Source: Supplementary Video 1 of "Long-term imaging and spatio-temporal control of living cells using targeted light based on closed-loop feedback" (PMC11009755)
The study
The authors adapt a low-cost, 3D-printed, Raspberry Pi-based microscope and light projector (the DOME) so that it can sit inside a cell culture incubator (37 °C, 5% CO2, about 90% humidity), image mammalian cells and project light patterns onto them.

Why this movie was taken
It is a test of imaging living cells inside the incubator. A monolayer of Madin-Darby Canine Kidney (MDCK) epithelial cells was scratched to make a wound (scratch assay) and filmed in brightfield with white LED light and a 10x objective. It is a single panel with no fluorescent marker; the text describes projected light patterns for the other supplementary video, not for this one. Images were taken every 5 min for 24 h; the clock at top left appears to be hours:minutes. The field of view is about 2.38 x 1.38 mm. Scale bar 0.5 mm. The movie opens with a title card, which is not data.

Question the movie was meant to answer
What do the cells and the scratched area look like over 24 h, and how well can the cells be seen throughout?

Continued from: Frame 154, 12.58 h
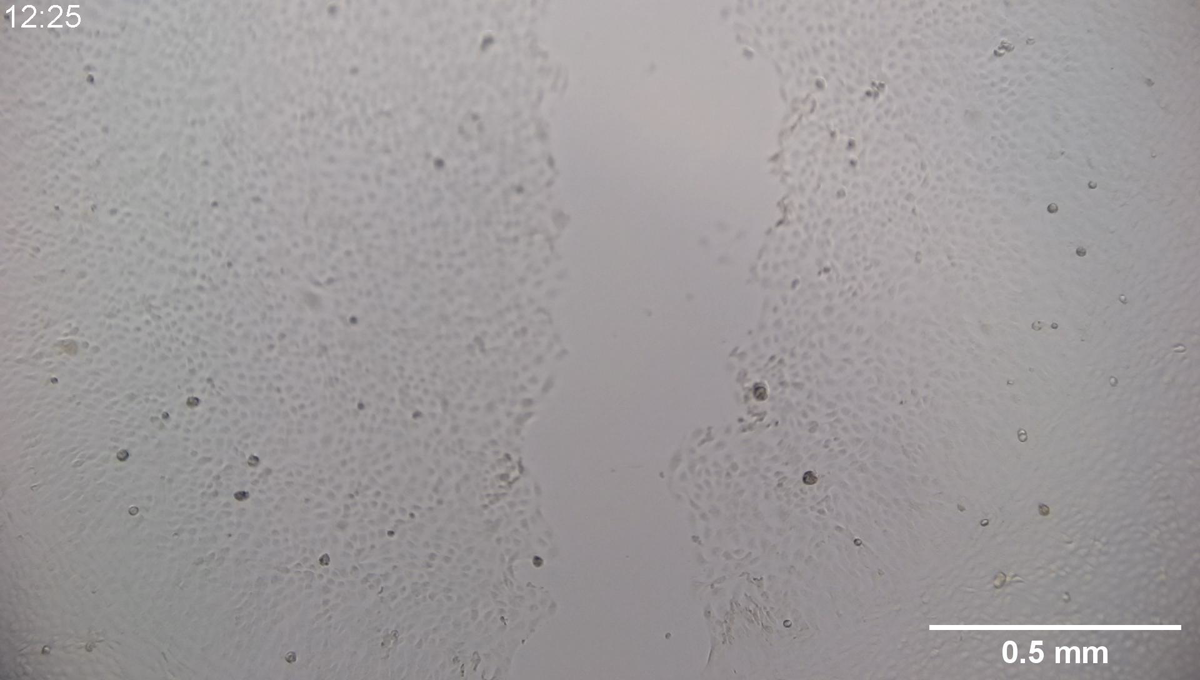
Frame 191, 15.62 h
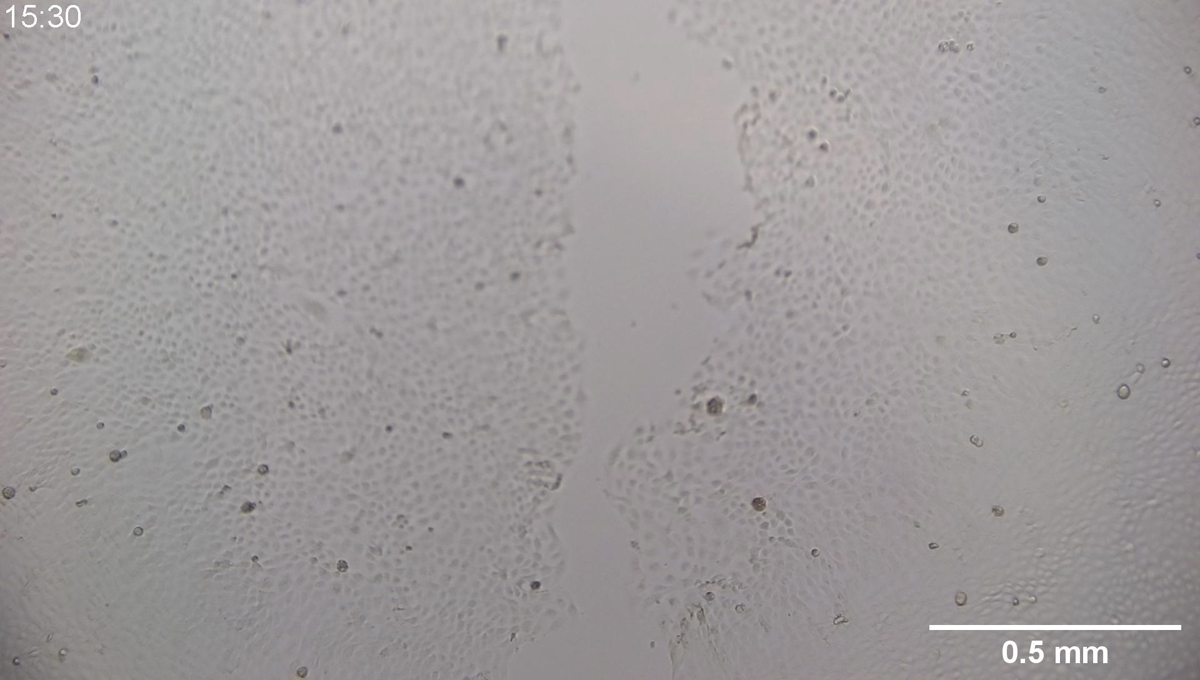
Both sheets keep advancing, but the gap is now closing very unevenly. Relative to debris fixed on the bare strip, the right lobe gained about 90 µm in 3 h 5 min, while the left hollow facing it gained about 120-140 µm and filled in. Only about 0.06 mm separates them, although cells have not met. Actomyosin tension at that hollow may have added to crawling. Cells there moved further ahead of the torn clump, which was carried along behind the margin.

On the right, the dark strip moved only about 25 µm while the edge just below it jumped roughly 75 µm ahead. Much of that jump is a merger: the right sheet met the small island of about four spread cells stranded in the gap at about 14:00-14:30, and these now form its tip there. The difference therefore says little about restraint by debris. Bodies 550-700 µm behind that edge moved inward 45-60 µm; if they ride on cells, deep followers are sustaining their pace.

My 19-22 h estimate was too uniform: the lobe could make contact within about an hour, while the widest upper stretch, about 0.34-0.36 mm, may stay open until about 24 h or later.

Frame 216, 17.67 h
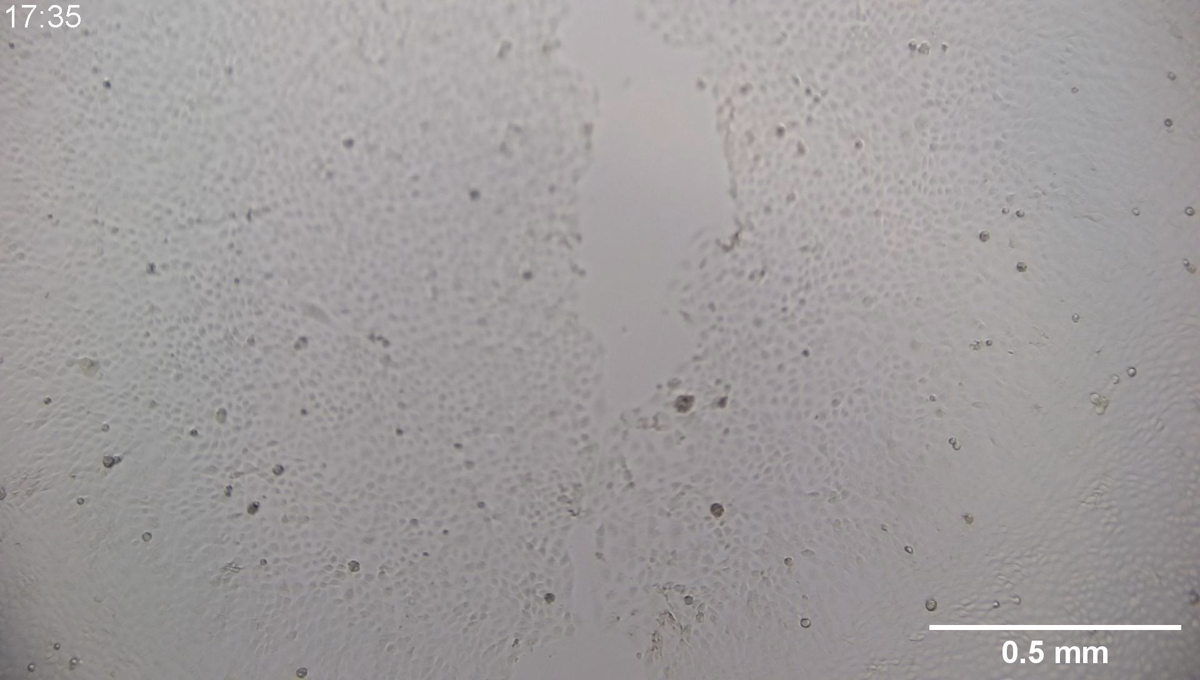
The two sheets have now met, and the join is lengthening, so the wound is no longer one continuous gap. Cells of the right lobe reached the left margin beside the torn clump at about 16:30; by 17:35 they form a continuous bridge roughly 0.15-0.2 mm long, with an upper pocket and a lower slit still open. Cells at the seam show no obvious piling up. In other MDCK wounds, meeting edges stop protruding and rebuild E-cadherin junctions; that is probably happening here, but brightfield cannot confirm it.

Relative to debris fixed on the bare strip, the left front gained about 40-55 µm in 2 h 5 min. The lower slit narrowed from about 0.14 to 0.06 mm and could seal within a few hours. The upper pocket narrowed only to about 0.27-0.29 mm, so it will probably outlast 24 h unless the seam zips upward. Bodies deep in both sheets still moved inward, mostly 20-40 µm, which suggests followers are still migrating.

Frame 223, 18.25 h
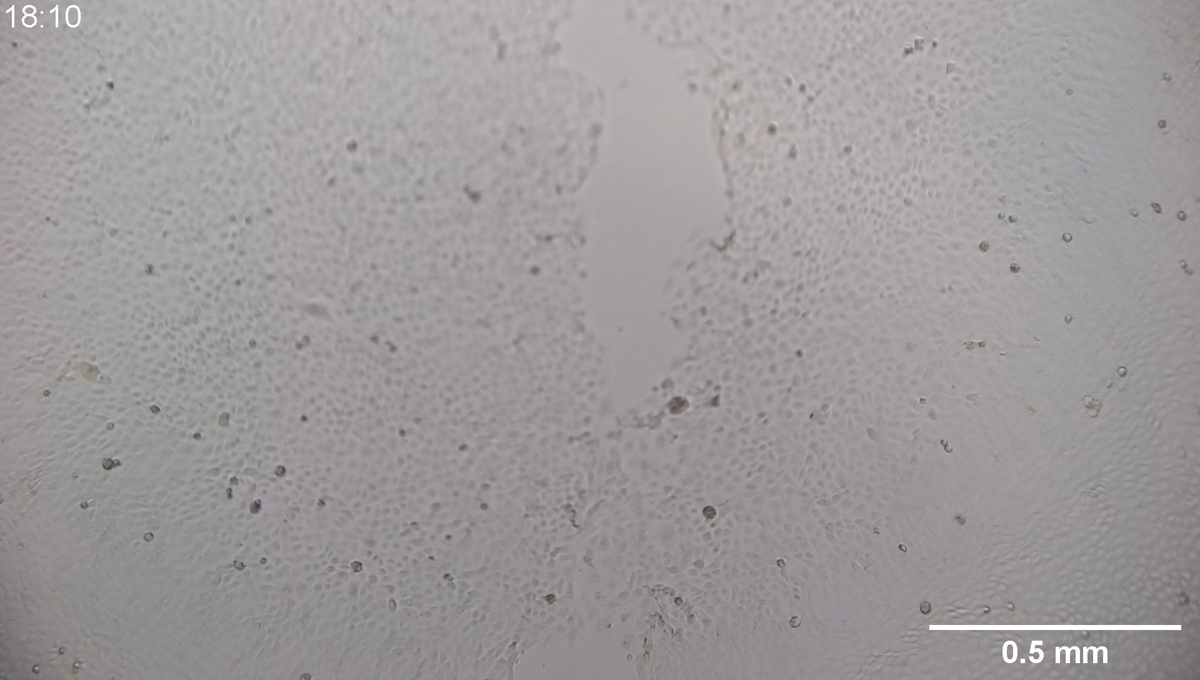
The two sheets have largely sealed the lower slit, roughly doubling the join to about 0.4 mm. Cell outlines now span most of what was bare surface, leaving a pocket at the slit's lower end. My "within a few hours" was too slow: about 0.06 mm was bridged in 35 minutes, faster than the earlier combined pace of 40-50 µm per hour. Edge cells probably flattened quickly across the narrow space, or thin lamellipodia too faint for brightfield already covered part of it.

Above the join, the lower part of the upper pocket narrowed slightly, but its widest stretch is still about 0.26-0.28 mm and its lower tip barely moved, so there is little sign of zipping upward. Bodies deep in both sheets moved inward roughly 7-14 µm relative to fixed debris, suggesting that followers keep migrating even after the fronts meet.

Deep in the left sheet, a stretched cell darkened at about 17:45 and had drawn into a compact dark ball by 18:00, which stayed without splitting. It arose in place, so a settling loose cell is unlikely; death with extrusion fits best, but no marker reports it. On the right sheet another cell divided normally at about 17:50.

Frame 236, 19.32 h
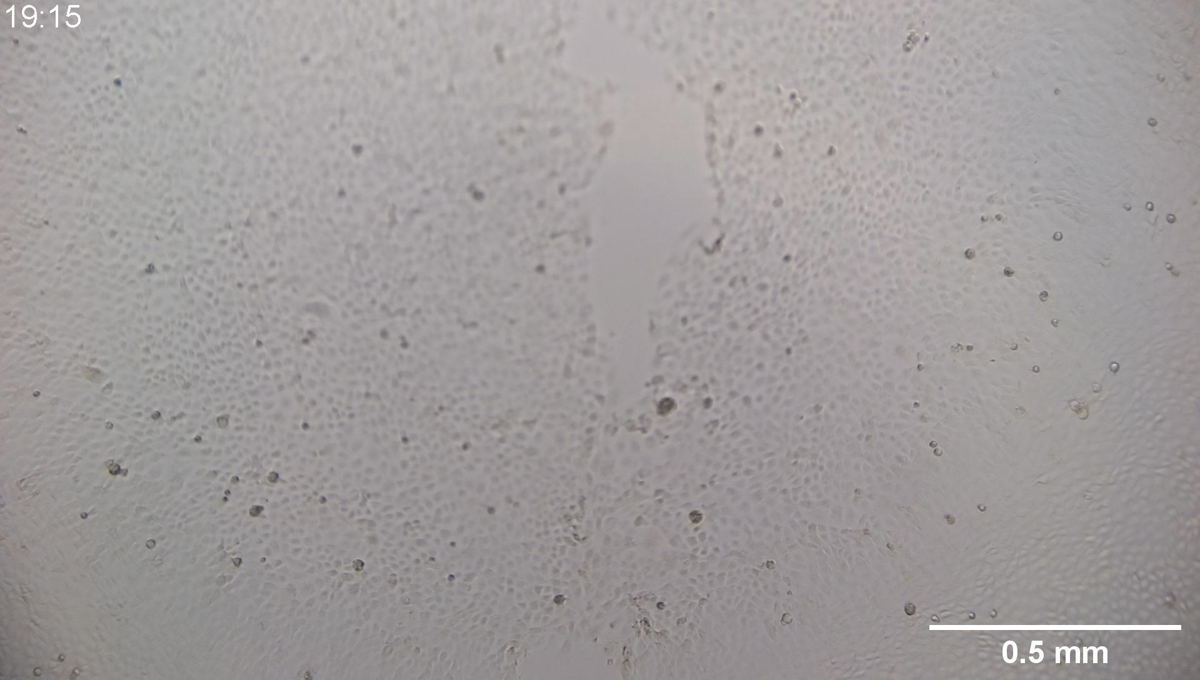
The sheets keep closing the upper pocket, now mainly through its lower half, where the right lobe's flank swings inward. Between the torn clump and the dark body beside the join, that flank came about 40-65 µm closer to the left margin in 65 minutes, leaving a strip roughly 0.1-0.13 mm wide. The widest stretch narrowed only about 25-30 µm, to about 0.25 mm. The strip's lower tip hardly moved, so closure is still by sides approaching rather than zipping. Cells on this flank probably crawl into a concave, less obstructed edge; a contractile actin cable could help. At these rates the strip could seal in 2-3 h, the widest part after 24 h.

Bodies about 240-270 µm to the right of the joined seam moved about 25-30 µm closer to it. If they ride on cells, followers still press inward after contact, probably repacking cells that had stretched across the gap. The visible part of the pocket at the field's lower edge shrank by about a third but remains open.

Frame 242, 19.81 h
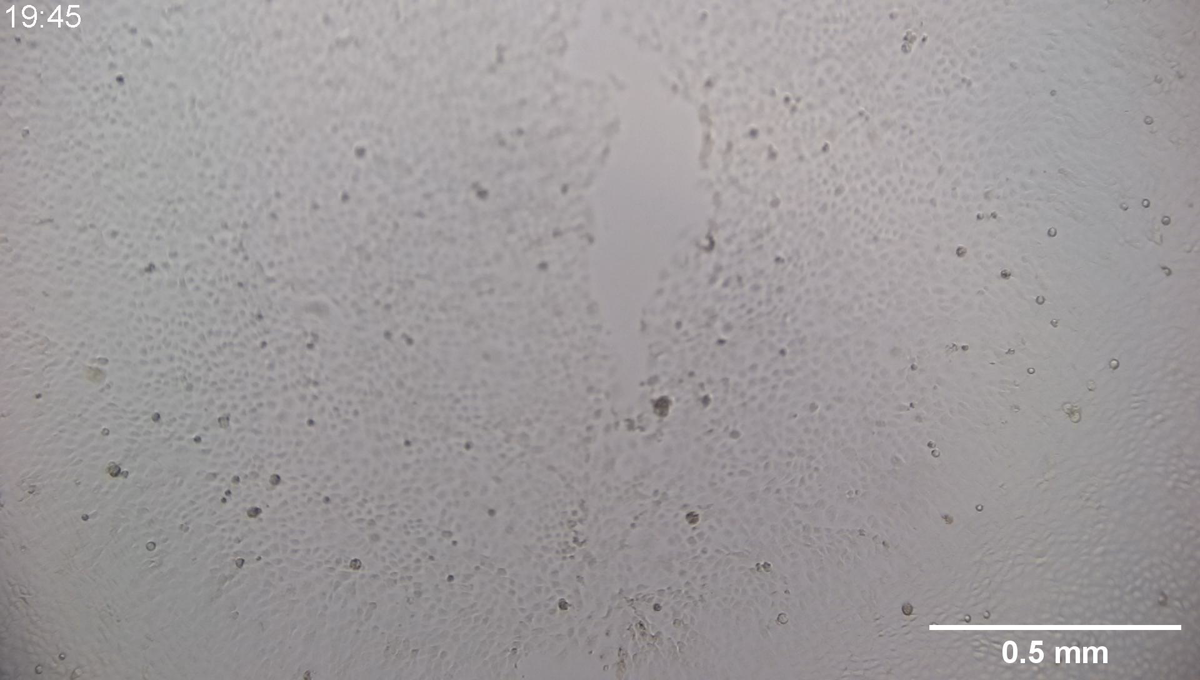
The two sheets keep closing the upper pocket from its sides, fastest at its narrow lower end. There the strip narrowed by about 25 µm in 30 minutes to roughly 75-90 µm, while the widest stretch lost only about 10-15 µm and remains about 0.23 mm wide. The strip's lower tip still shows no clear upward movement, which again argues against zipping. At these rates the strip could seal around 21-22 h, leaving the widest part open at 24 h.

The left sheet's upper shoulder also came forward, so the pocket's upper half narrowed by about 25-30 µm. Both sheets therefore contribute, probably by crawling, with actomyosin tension possible along the curved margin.

The rears of the two sheets also drew about 8 µm closer together, so followers are still moving inward, slowly. How much belongs to each sheet cannot be told: debris on the bare strip showed the field sliding sideways by several micrometres per hour, enough to make the far left look still, and that debris is now covered.

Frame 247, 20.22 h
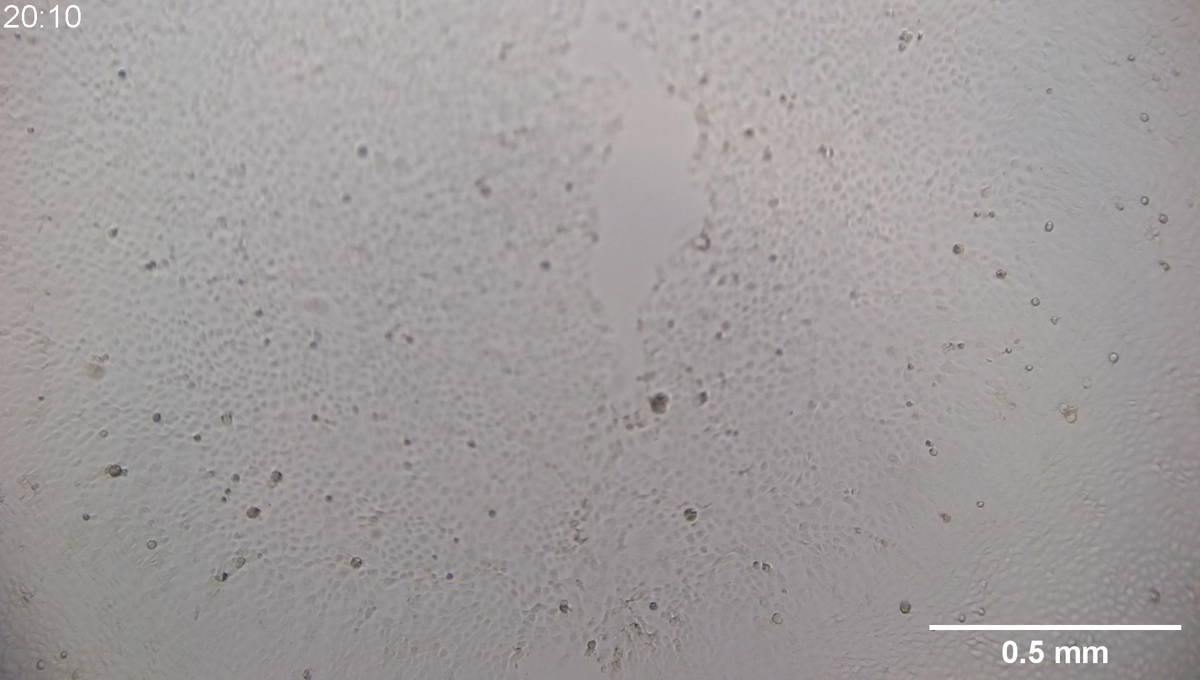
The two sheets keep closing the upper pocket from its sides. In 25 minutes the narrow lower strip shrank by about 15-20 µm to roughly 60 µm, and the widest stretch by a similar amount to about 0.21 mm. Strip and widest part are now narrowing at similar rates, as expected if cells crawl in from both sides. The strip's tip is too indistinct to show zipping. Since the earlier slit of this width was bridged within 35 minutes, the strip could seal by about 21 h, while the widest part may just outlast 24 h. The rears of the sheets drew about 6 µm closer together, so followers still press inward.

Two cells collapsed in place. Deep in the left sheet, an outlined flat cell contracted into a dark ball between 19:50 and 20:00, and at the edge of the lower pocket another darkened at 20:00 and drew in by 20:10. Neither split into daughters, and both arose from cells already in the sheet, so settling debris is unlikely; death with extrusion is the best guess, without a marker to prove it. Elsewhere on the right sheet a cell about 0.25 mm from the wound was dividing at about 19:35-19:50, so rounding for division looks different: brief, and ending in two daughters.

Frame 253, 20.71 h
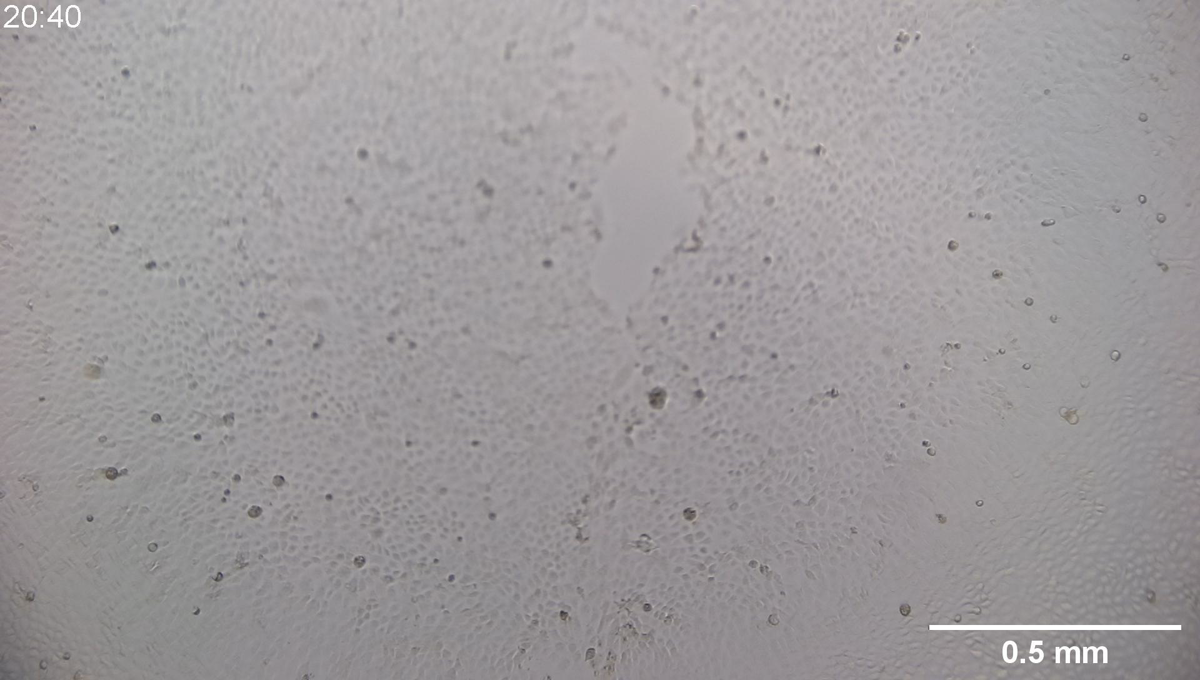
The two sheets have now bridged most of the narrow strip at the pocket's lower end. Cell outlines cover a further 0.1 mm or so of what was bare surface, and the open tip lies clearly higher above the dark body at the join. Just above the new tip the pocket narrowed little, so the closed end moved up faster than the sides approached. This weakens my repeated argument against zipping. Opposing cells may attach in sequence up the taper, though its narrowest part would also fill first by ordinary spreading, or from thin lamellipodia too faint for brightfield.

The widest stretch lost only about 10-15 µm and remains near 0.2 mm, so it should still be open at 24 h. The pocket at the field's lower edge has filled with cells almost completely where it is visible, leaving the upper pocket as the main opening.

In the joined tissue, right of the seam, a broad flat cell began to ruffle at 20:35 and by 20:40 had drawn into a bright, lobed body trailing thin fibres. This is probably a cell dying and being extruded; neighbours stay packed around it and no hole opens. On the right sheet another cell divided at about 20:15.

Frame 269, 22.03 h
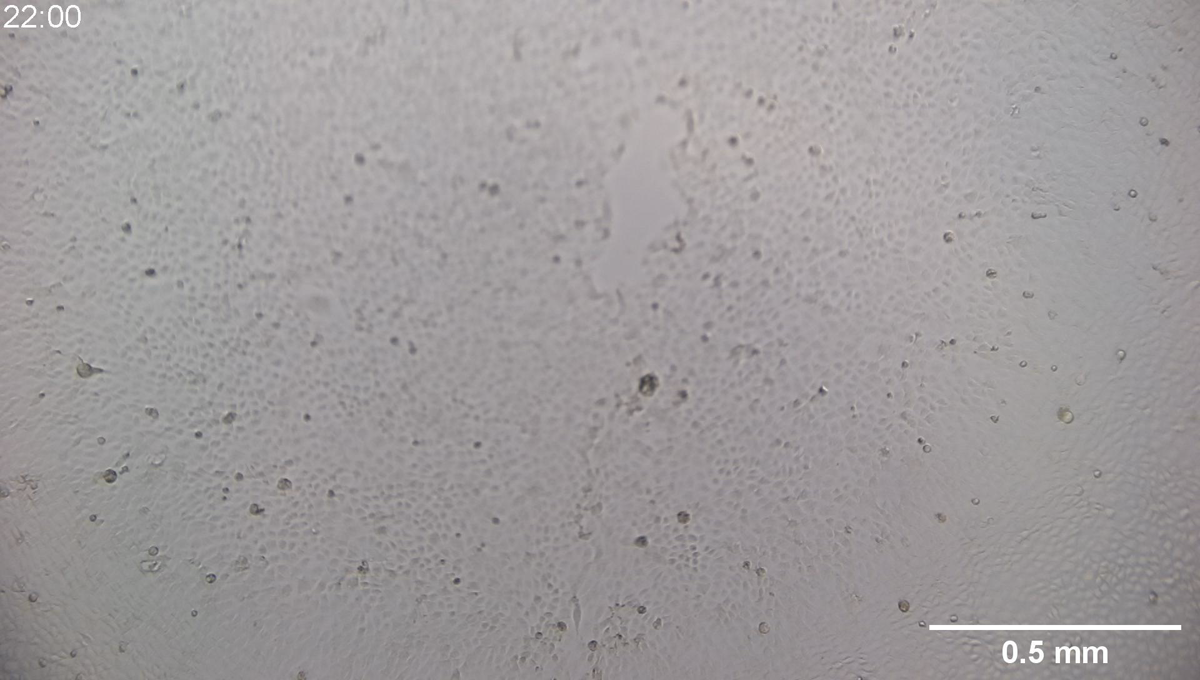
The two sheets are now closing the upper pocket from all sides. In 80 minutes its widest part narrowed by about 50-60 µm to roughly 0.15 mm. Cells also filled the shallow upper end, and the lower tip moved up about 45 µm, so the bare area has roughly halved.

Bodies near the join below the tip, including the large dark one, moved up about 25 µm, while bodies on either side moved inward roughly 10-25 µm. If they ride on cells, about half the tip's rise is tissue drawn into the hole, which weakens the zipping explanation in my last note. Inward crawling on every side would do this; a contractile actomyosin ring, described around small MDCK wounds, may help but cannot be seen.

A small pale patch below the tip was gone by about 21:20: probably a last remnant of bare strip, or a very flat cell. Closure around 24 h now seems possible, though not certain.

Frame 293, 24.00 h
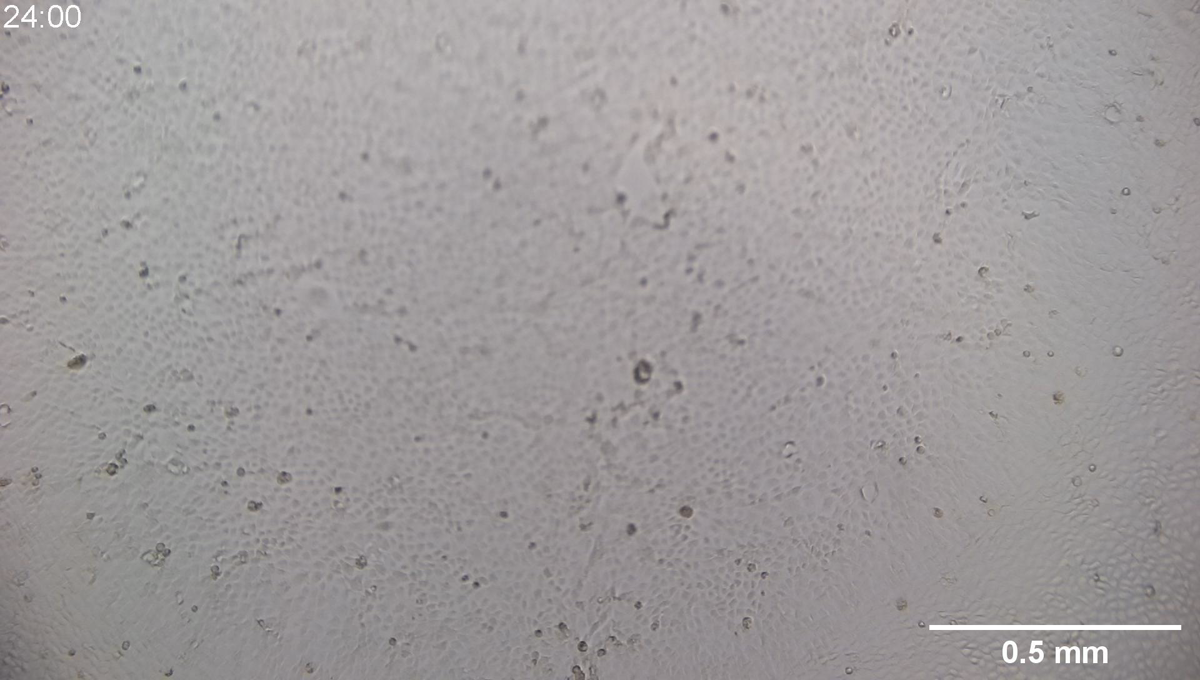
The two sheets have all but closed the wound, but at 24:00 a pale hole about 0.07 mm wide and 0.1-0.14 mm long remains beside the torn clump. Its narrow lower tail filled first, by about 23:00, raising the tip by about 90 µm while bodies on the join below rose by only 5-20 µm. Here, spreading or sequential joining explains more than tissue being drawn upward, partly reviving the zipping idea I discounted at 22 h. The hole's sides then kept approaching at about 35-40 µm per hour, with no clear final acceleration, so crawling could suffice; an actomyosin ring remains possible but unseen.

The torn clump moved about 45 µm inward and upward. A dark body that appeared on the left margin by 22:20 travelled with it, and could be a dying, rounded or settled cell. The rears of the two sheets drew only about 5 µm closer in these 2 h, so the deep inflow of followers has nearly stopped.

Cell outlines stay visible in much of the field, though the upper centre is blurred. Migration and spreading are the main visible sources of cover. Cells have also divided in both sheets through much of the movie, so proliferation contributed, but its share cannot be measured without counting all cells.

